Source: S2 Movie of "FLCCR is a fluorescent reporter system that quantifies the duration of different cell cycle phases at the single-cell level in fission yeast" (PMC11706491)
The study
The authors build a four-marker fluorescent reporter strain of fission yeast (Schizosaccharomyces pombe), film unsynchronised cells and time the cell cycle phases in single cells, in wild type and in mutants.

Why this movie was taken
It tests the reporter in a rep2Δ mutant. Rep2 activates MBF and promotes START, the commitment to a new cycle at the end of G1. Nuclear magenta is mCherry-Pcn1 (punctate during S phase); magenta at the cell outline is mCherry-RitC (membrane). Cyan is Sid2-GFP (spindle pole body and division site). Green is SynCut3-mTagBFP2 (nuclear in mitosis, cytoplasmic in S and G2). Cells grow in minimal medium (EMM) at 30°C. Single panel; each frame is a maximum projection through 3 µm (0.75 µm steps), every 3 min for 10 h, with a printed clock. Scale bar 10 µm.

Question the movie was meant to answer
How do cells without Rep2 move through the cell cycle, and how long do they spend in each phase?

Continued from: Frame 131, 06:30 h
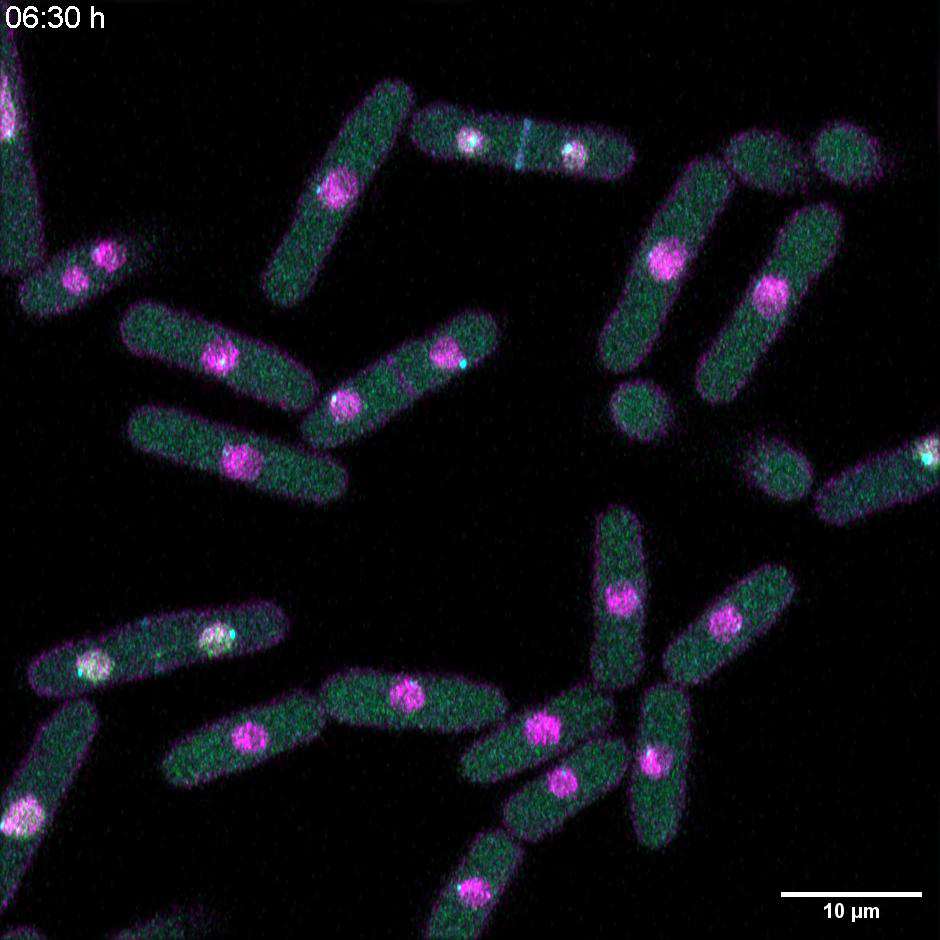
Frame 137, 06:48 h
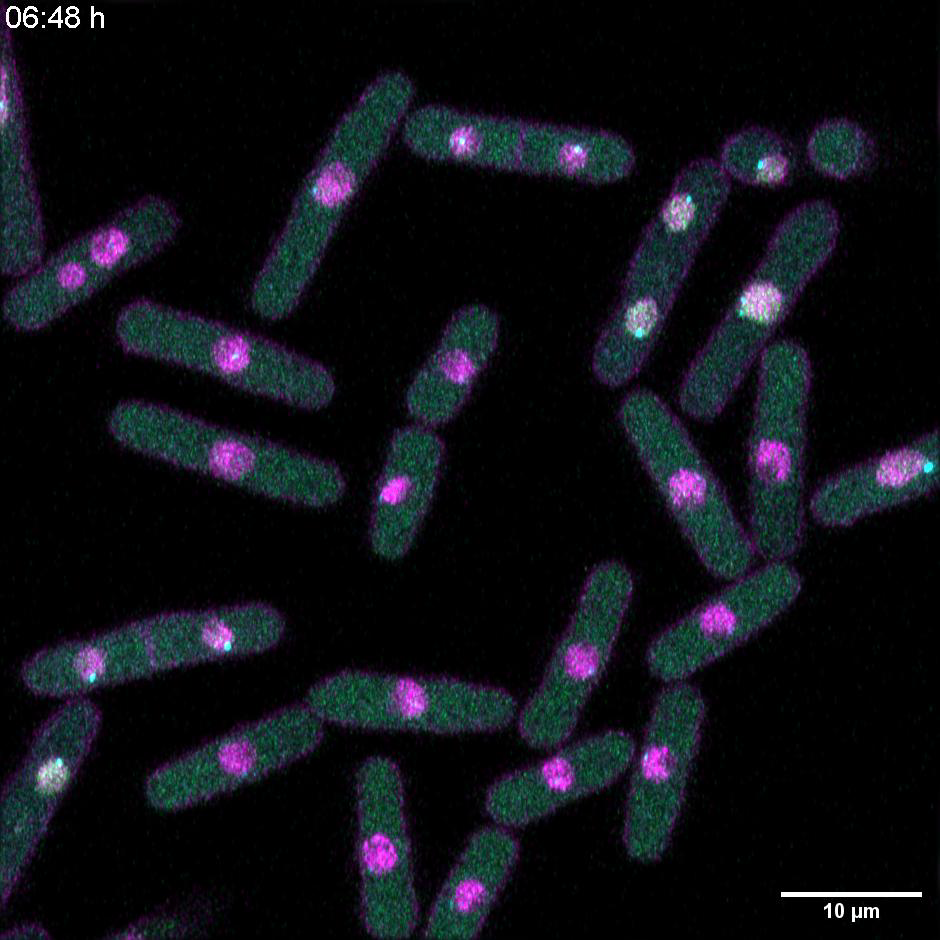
Without Rep2, cells still pass rapidly through mitosis once they begin it. One upper-right cell, about 17 µm long, fills its nucleus with SynCut3 by 06:36, stretches it by 06:45 and has two nuclei at 06:48, when its neighbour is importing SynCut3. The upended cell beside them loses cytoplasmic SynCut3 from about 06:36; a SynCut3-rich nucleus with Sid2 then appears at 06:45–06:48, probably carried into the imaged depth by anaphase.

Late START probably recurs in the central daughters: they separate, and one, lying flat again at 06:48, holds compact, bright Pcn1 while its sister remains more even. In the upper and lower-left cells Sid2 leaves the division site as RitC marks the septum, but Pcn1 is not clearly clustered, consistent with G1.

The upper cell's apparent sister reaches about 19 µm, still in G2, roughly 40 minutes after the upper cell entered mitosis, strengthening the view that size alone does not time entry. The cell with two Pcn1 bodies now lies flatter and keeps both, unequal in size, supporting a segregation fault.

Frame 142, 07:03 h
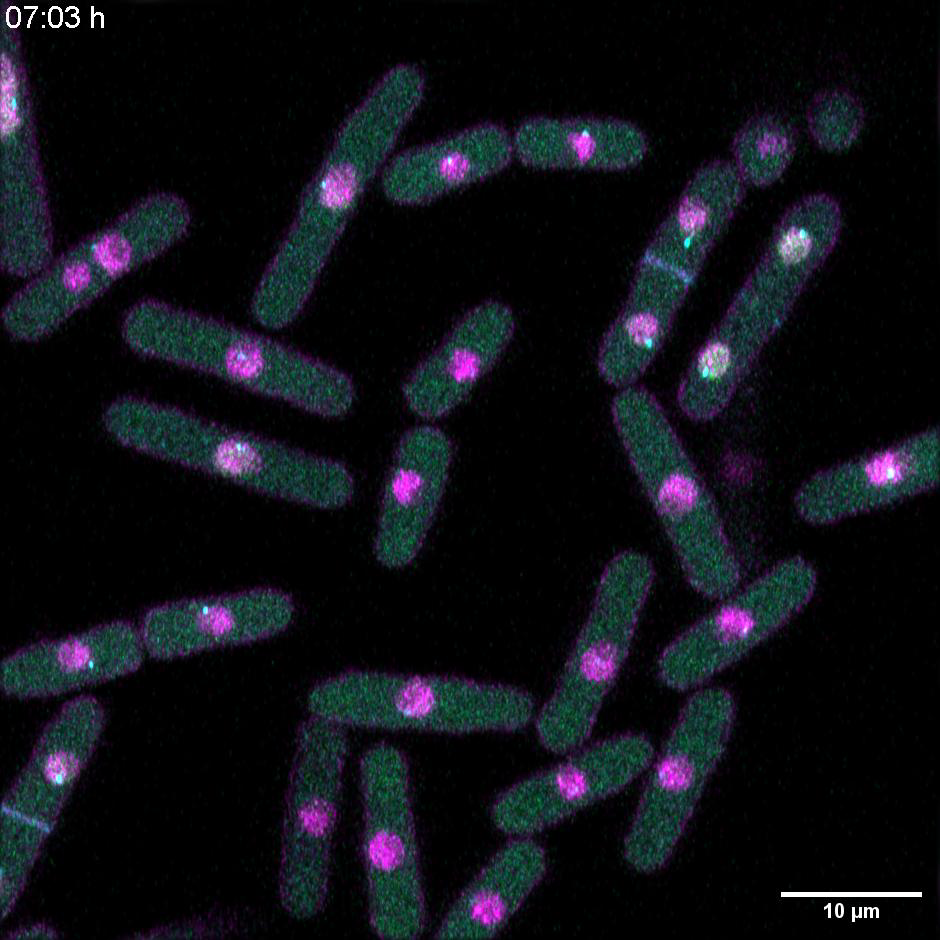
The late START pattern without Rep2 now recurs in two small sister pairs. In the central pair, the lagging sister gathers Pcn1 by about 06:57–07:00, roughly 10 minutes after its partner, although both had already separated. The upper pair parts by 06:51–06:54. Its right-hand cell then compacts Pcn1 from 06:54 while keeping a Sid2 spot, so Sid2 at the pole need not fade before replication becomes visible. The lower-left sisters separate with fairly even Pcn1, consistent with G1.

Mitosis stays fast at upper right: one cell fills its nucleus with SynCut3 by 06:51, stretches it by 06:57 and has two nuclei at 07:00. In its neighbour, Sid2 reaches the cell middle by 06:54 and spans it by 06:57, while nuclear SynCut3 declines.

The long-lagging upper cell, about 21 µm, imports SynCut3 only partway, reaching about three times the cytoplasmic level nearly an hour after its sister divided. Its CDK activity seems to be rising slowly below the mitotic threshold. The lower of the left-hand pair imports more clearly.

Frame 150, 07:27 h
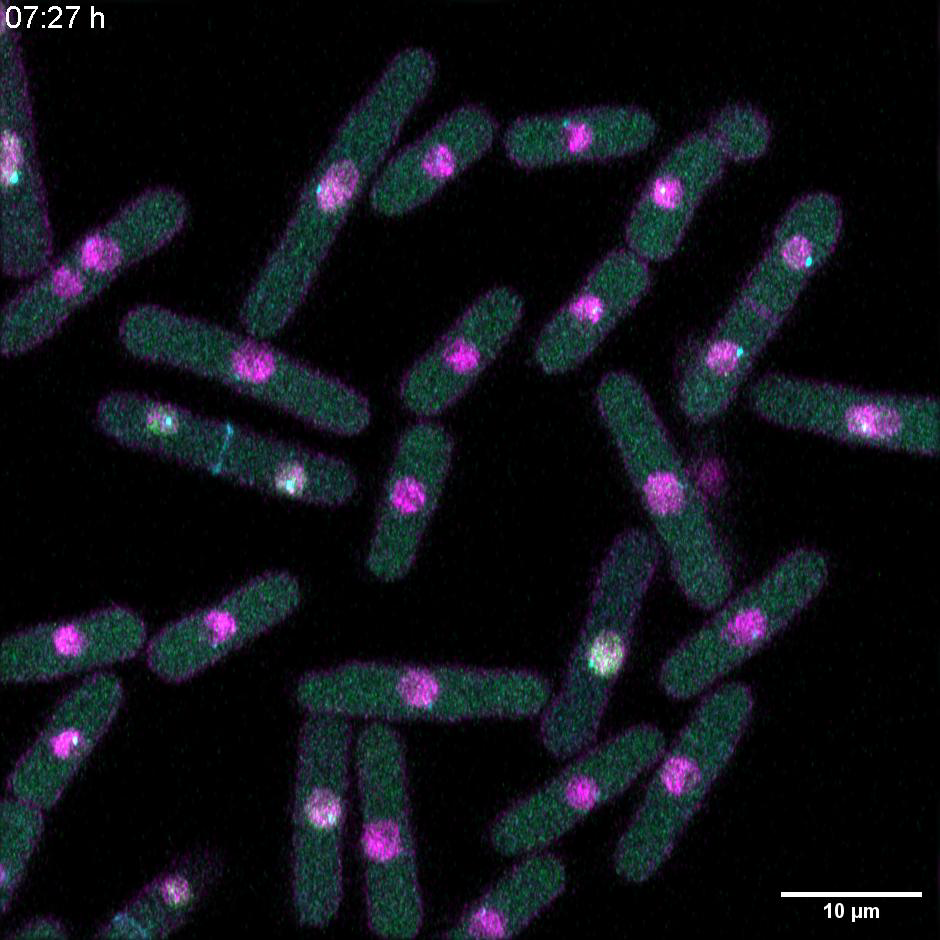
Late START recurs in three more small daughter pairs without Rep2. The upper-right septated cell loses Sid2 from its division site by 07:12, keeps a RitC-marked septum, and separates by about 07:24, with Pcn1 becoming patchy only around then. At lower left, the already parted sisters gather Pcn1 from about 07:12–07:15, and the daughter below them shows a compact Pcn1 cluster by 07:21–07:27. G1 therefore probably outlasts cytokinesis here, while the right-hand neighbour, newly septated, still has fairly even Pcn1.

Mitosis stays fast in the lower left-hand cell: SynCut3 fills its nucleus by 07:06, anaphase stretches it by 07:15, two nuclei are apart by 07:18, and Sid2 spans the middle by 07:24. Its neighbour of similar length, about 19 µm, shows no import, again arguing against size alone timing entry. Another cell, at lower centre-right, imports SynCut3 by 07:24–07:27.

The long upper cell, now about 23 µm, still holds SynCut3 at only about three times the cytoplasmic level with one undivided nucleus, so its entry is slow or stalled.

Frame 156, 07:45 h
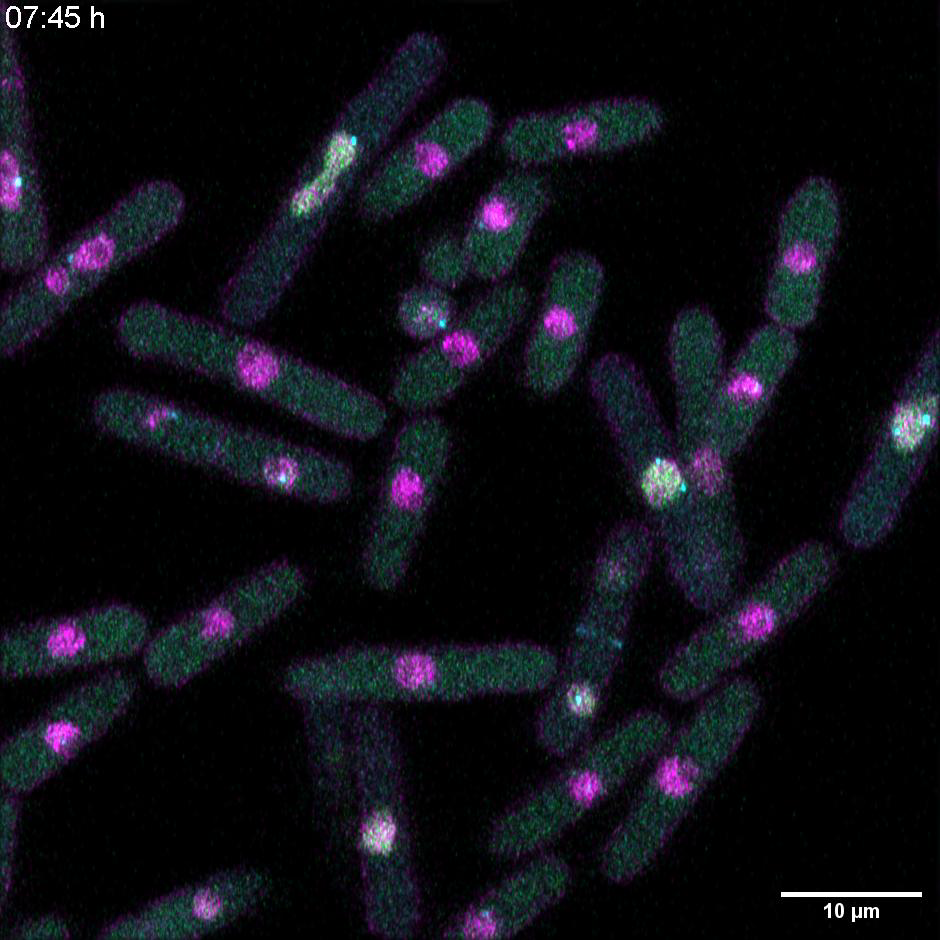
The long upper cell finally completes mitotic entry, so its G2/M switch was slow rather than blocked. Its nuclear SynCut3 strengthens from 07:36 and the nucleus stretches by 07:45, at about 24 µm. Anaphase follows full import by under ten minutes, so the delay lies before commitment. A left-hand G2 cell of about 20 µm still shows no import, roughly 40 minutes after its neighbour, so size still does not predict entry alone.

Late START recurs in the right-hand daughters: they look separated by 07:36, and Pcn1 compacts in the lower one by about 07:39–07:45, still with a Sid2 spot, while its sister stays more even. Sid2 can therefore outlast replication onset.

Mitosis stays brisk at lower centre-right: the nucleus stretches by 07:36, divides by 07:39, and Sid2 marks the middle by 07:42. Three more cells, at right centre, the right edge and lower centre, now have SynCut3-rich nuclei. The lower-centre cell's neighbour imported SynCut3 by 07:36, then left the imaged depth, so its anaphase is unseen.

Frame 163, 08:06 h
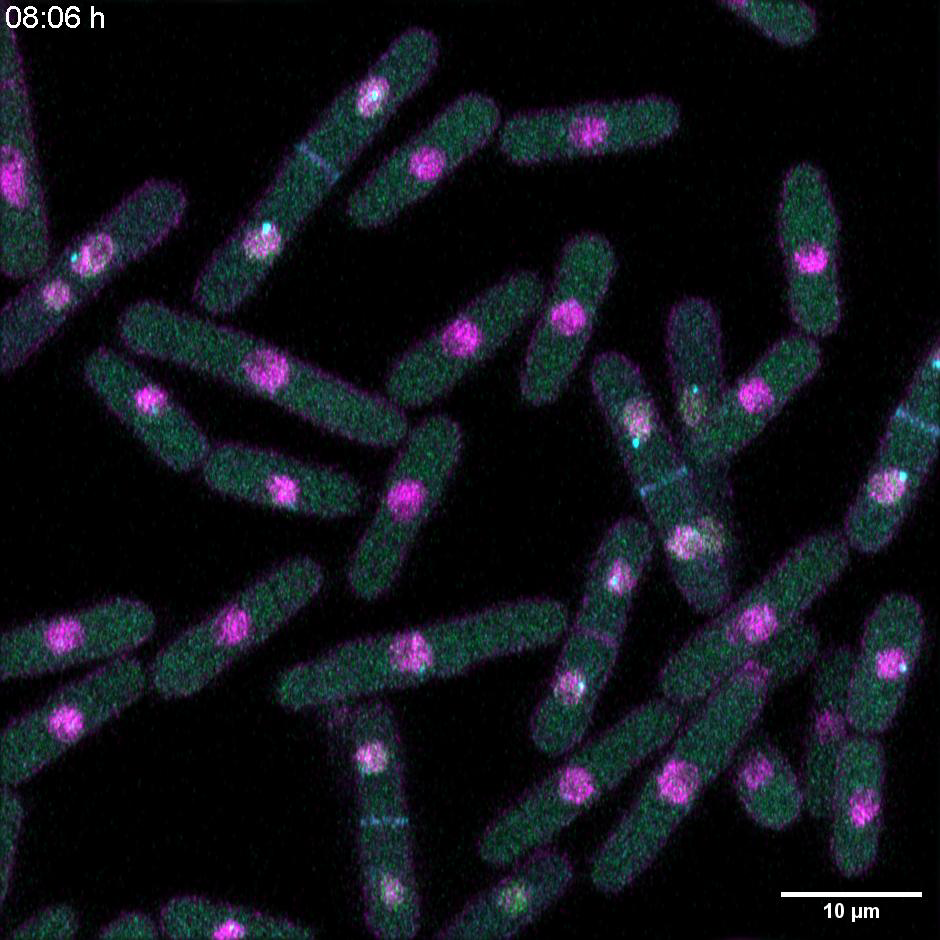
Several cells complete nuclear division together, so mitosis stays quick without Rep2 even when entry was late. The long upper cell has two nuclei by 07:48–07:51. The right-centre, right-edge and lower-centre cells stretch their nuclei at 07:51 and divide them by 07:54. All four carry Sid2 across the middle by 08:00. The cell overlapping the right-centre one shows nuclear SynCut3 by 08:00 and two nuclei by 08:03.

START looks graded rather than tied to separation. In the left-hand sisters, each about 10 µm, Pcn1 brightens and compacts by 07:48 in one, while the septum still joins them, and by 07:51 in the other, as they begin to part. That is about 30 minutes after their nuclei divided, between the large and the smallest daughters. The lagging upper right-hand sister is later: it gathers Pcn1 from about 07:54, long after separating and roughly 10–15 minutes after its partner.

The cell with two Pcn1 bodies now seems to enter mitosis, with SynCut3 rising in both by 08:06. Both are therefore probably import-competent nuclei, although the smaller one's DNA content is unknown. The left-hand G2 cell, now about 22 µm, still shows no import, an hour after its neighbour.

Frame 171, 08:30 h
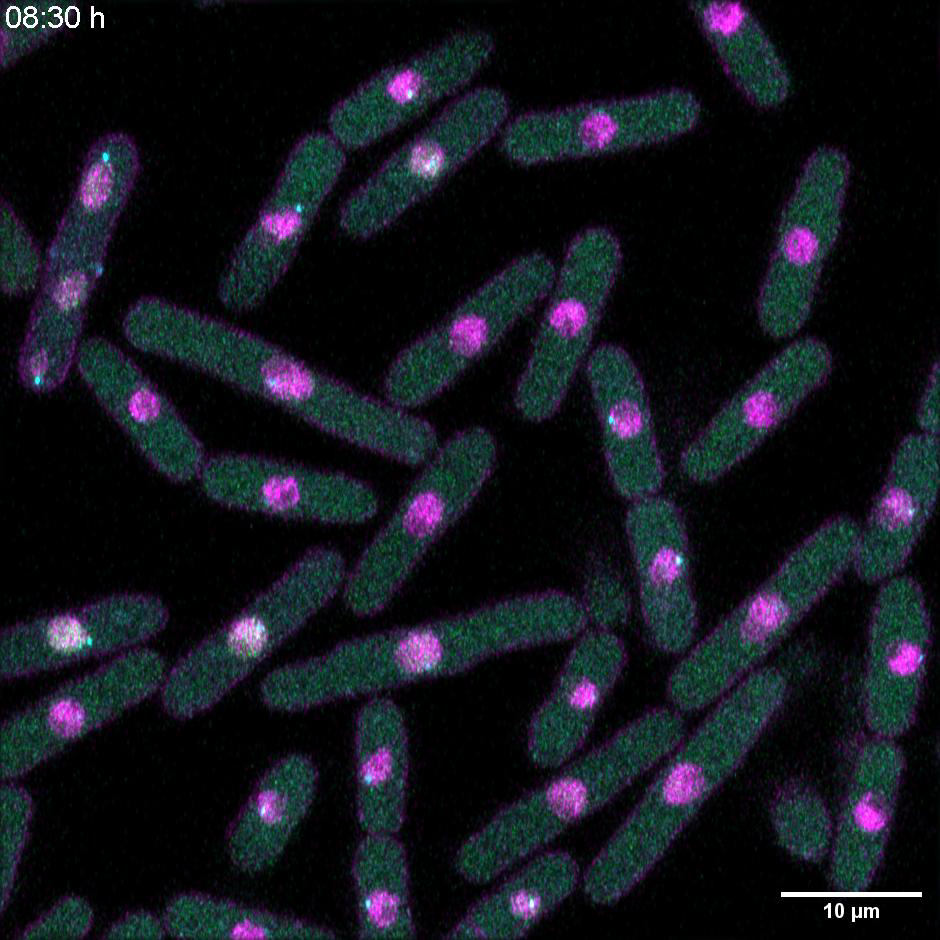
The cell with two Pcn1 bodies now gives stronger evidence of a segregation fault. Its larger nucleus stretches by 08:18, with Sid2 at both ends; one pole then travels past the smaller body, trailing only a small nuclear mass to the far cell end by 08:24–08:27. By 08:30 three unequal bodies are present. Sid2 marks only the outer two, so the middle one is probably the old extra body, left undivided without its own spindle, and the larger nucleus has divided unequally.

Size alone again fails to time mitosis: three cells of about 15–17 µm import SynCut3 by 08:27–08:30, while two of about 24 µm still keep it cytoplasmic. The two lower-left importers are sisters that clustered Pcn1 from about 07:12–07:15, again an interval of roughly 75 minutes.

START stays graded. The long upper cell's 12 µm daughters gather Pcn1 from about 08:21–08:27, as they part. The lower centre daughter does so only after separating by 08:15, while the right-centre pair separates with fairly even Pcn1. In the right-hand sisters Pcn1 stays concentrated for only about 20–25 minutes before spreading, so their S phase began late but was not clearly longer.

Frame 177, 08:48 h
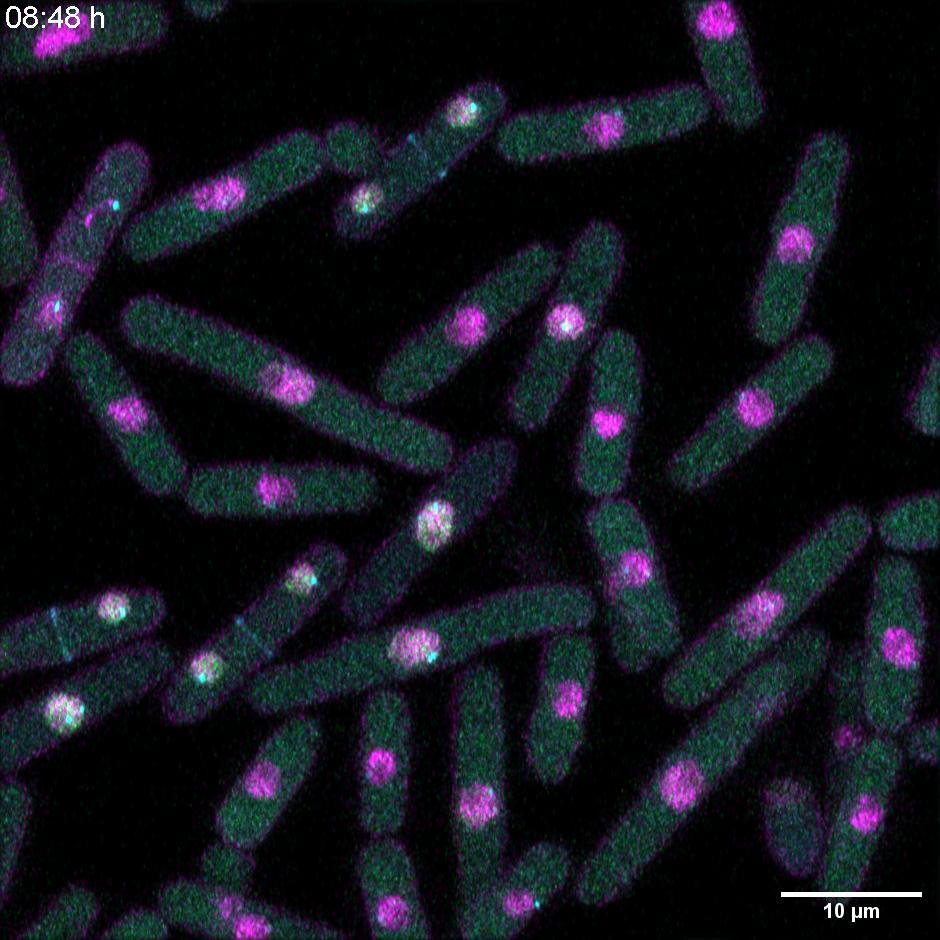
Once committed, Rep2-deficient cells again complete mitosis rapidly. The three importers fill their nuclei with SynCut3 by 08:33–08:36, stretch them around 08:39–08:42 and have two nuclei by 08:42–08:45; Sid2 reaches the division site by 08:48. A central cell of about 16 µm and the remaining lower-left cell strongly import SynCut3 by 08:48, while another of about 15 µm is starting. Two cells of about 25–26 µm still keep SynCut3 mainly cytoplasmic, although Sid2 brightens beside the lower one's nucleus, so their G2/M delay persists.

Late START also recurs in the right-centre daughters: already separated, the upper compacts Pcn1 by about 08:42–08:48, while its sister stays broader and keeps Sid2.

The abnormal cell's mitosis ends in nuclear loss. Its large upper nucleus is intact at 08:33, pales at 08:36 and is reduced to a thin Pcn1 strip beside its Sid2 spot by 08:39, while cytoplasmic mCherry climbs to about twice its neighbours' level. The nucleus has probably ruptured or lost import, spilling Pcn1, because the spindle pole and the RitC-marked septum stay in the imaged depth throughout. The small lower mass also disappears by 08:36 and its Sid2 spot moves beside the middle body, so the lower daughter keeps that body alone.

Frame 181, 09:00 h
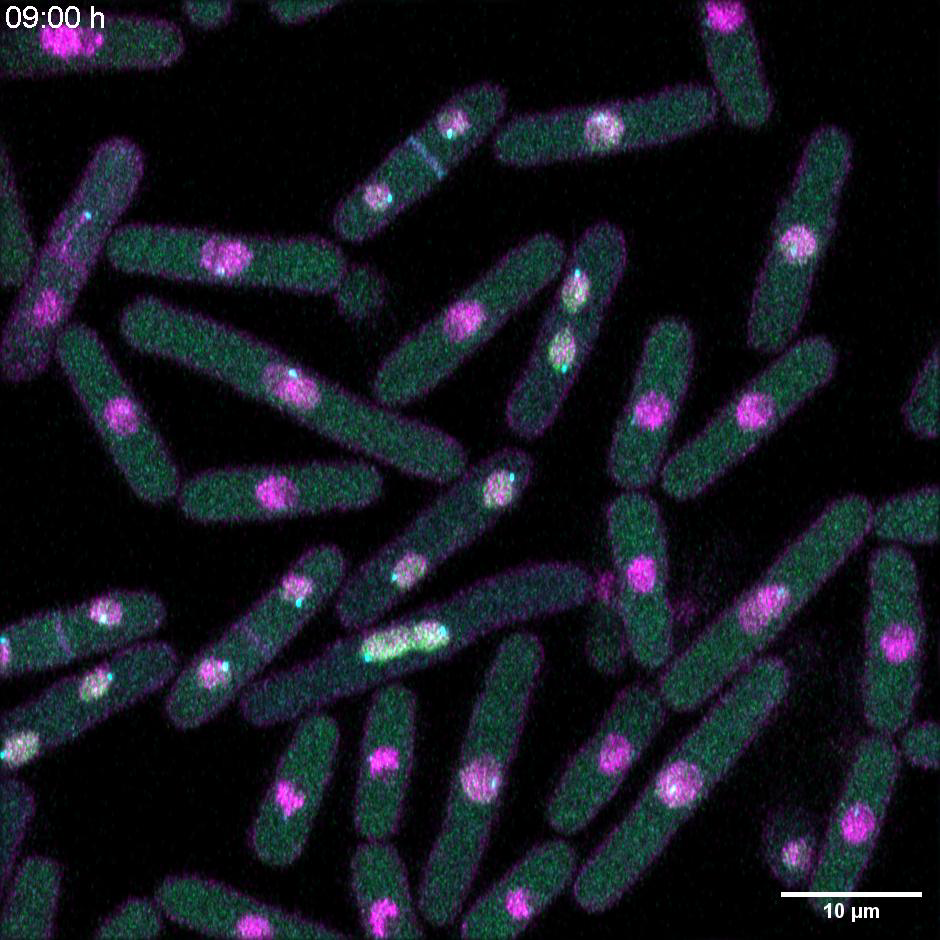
The long lower cell finally commits to mitosis, again placing the delay before commitment rather than in mitosis itself. At about 26 µm, it fills its nucleus with SynCut3 at 08:51–08:54, with Sid2 on two poles, and anaphase stretches the nucleus by 09:00. The roughly 27 µm cell above still keeps SynCut3 mainly cytoplasmic despite a Sid2 spot at its nucleus. Meanwhile, two cells of only about 16 µm, at the top and upper right, begin importing SynCut3, so length alone still does not predict entry.

The three shorter importers divide their nuclei by 08:57–09:00. Among the cells that divided just earlier, the lower-centre one loses Sid2 from its division site by 09:00 as RitC marks the septum.

Late START probably recurs in three small, separated daughters near the bottom: Pcn1 compacts from about 08:54 in one and by 08:57–09:00 in the others. The abnormal cell remains septated. Its upper daughter still has only a thin Pcn1 strip ending at a Sid2 spot and an mCherry-rich cytoplasm, so it has not rebuilt a nucleus that retains Pcn1; the lower daughter keeps one nuclear body.

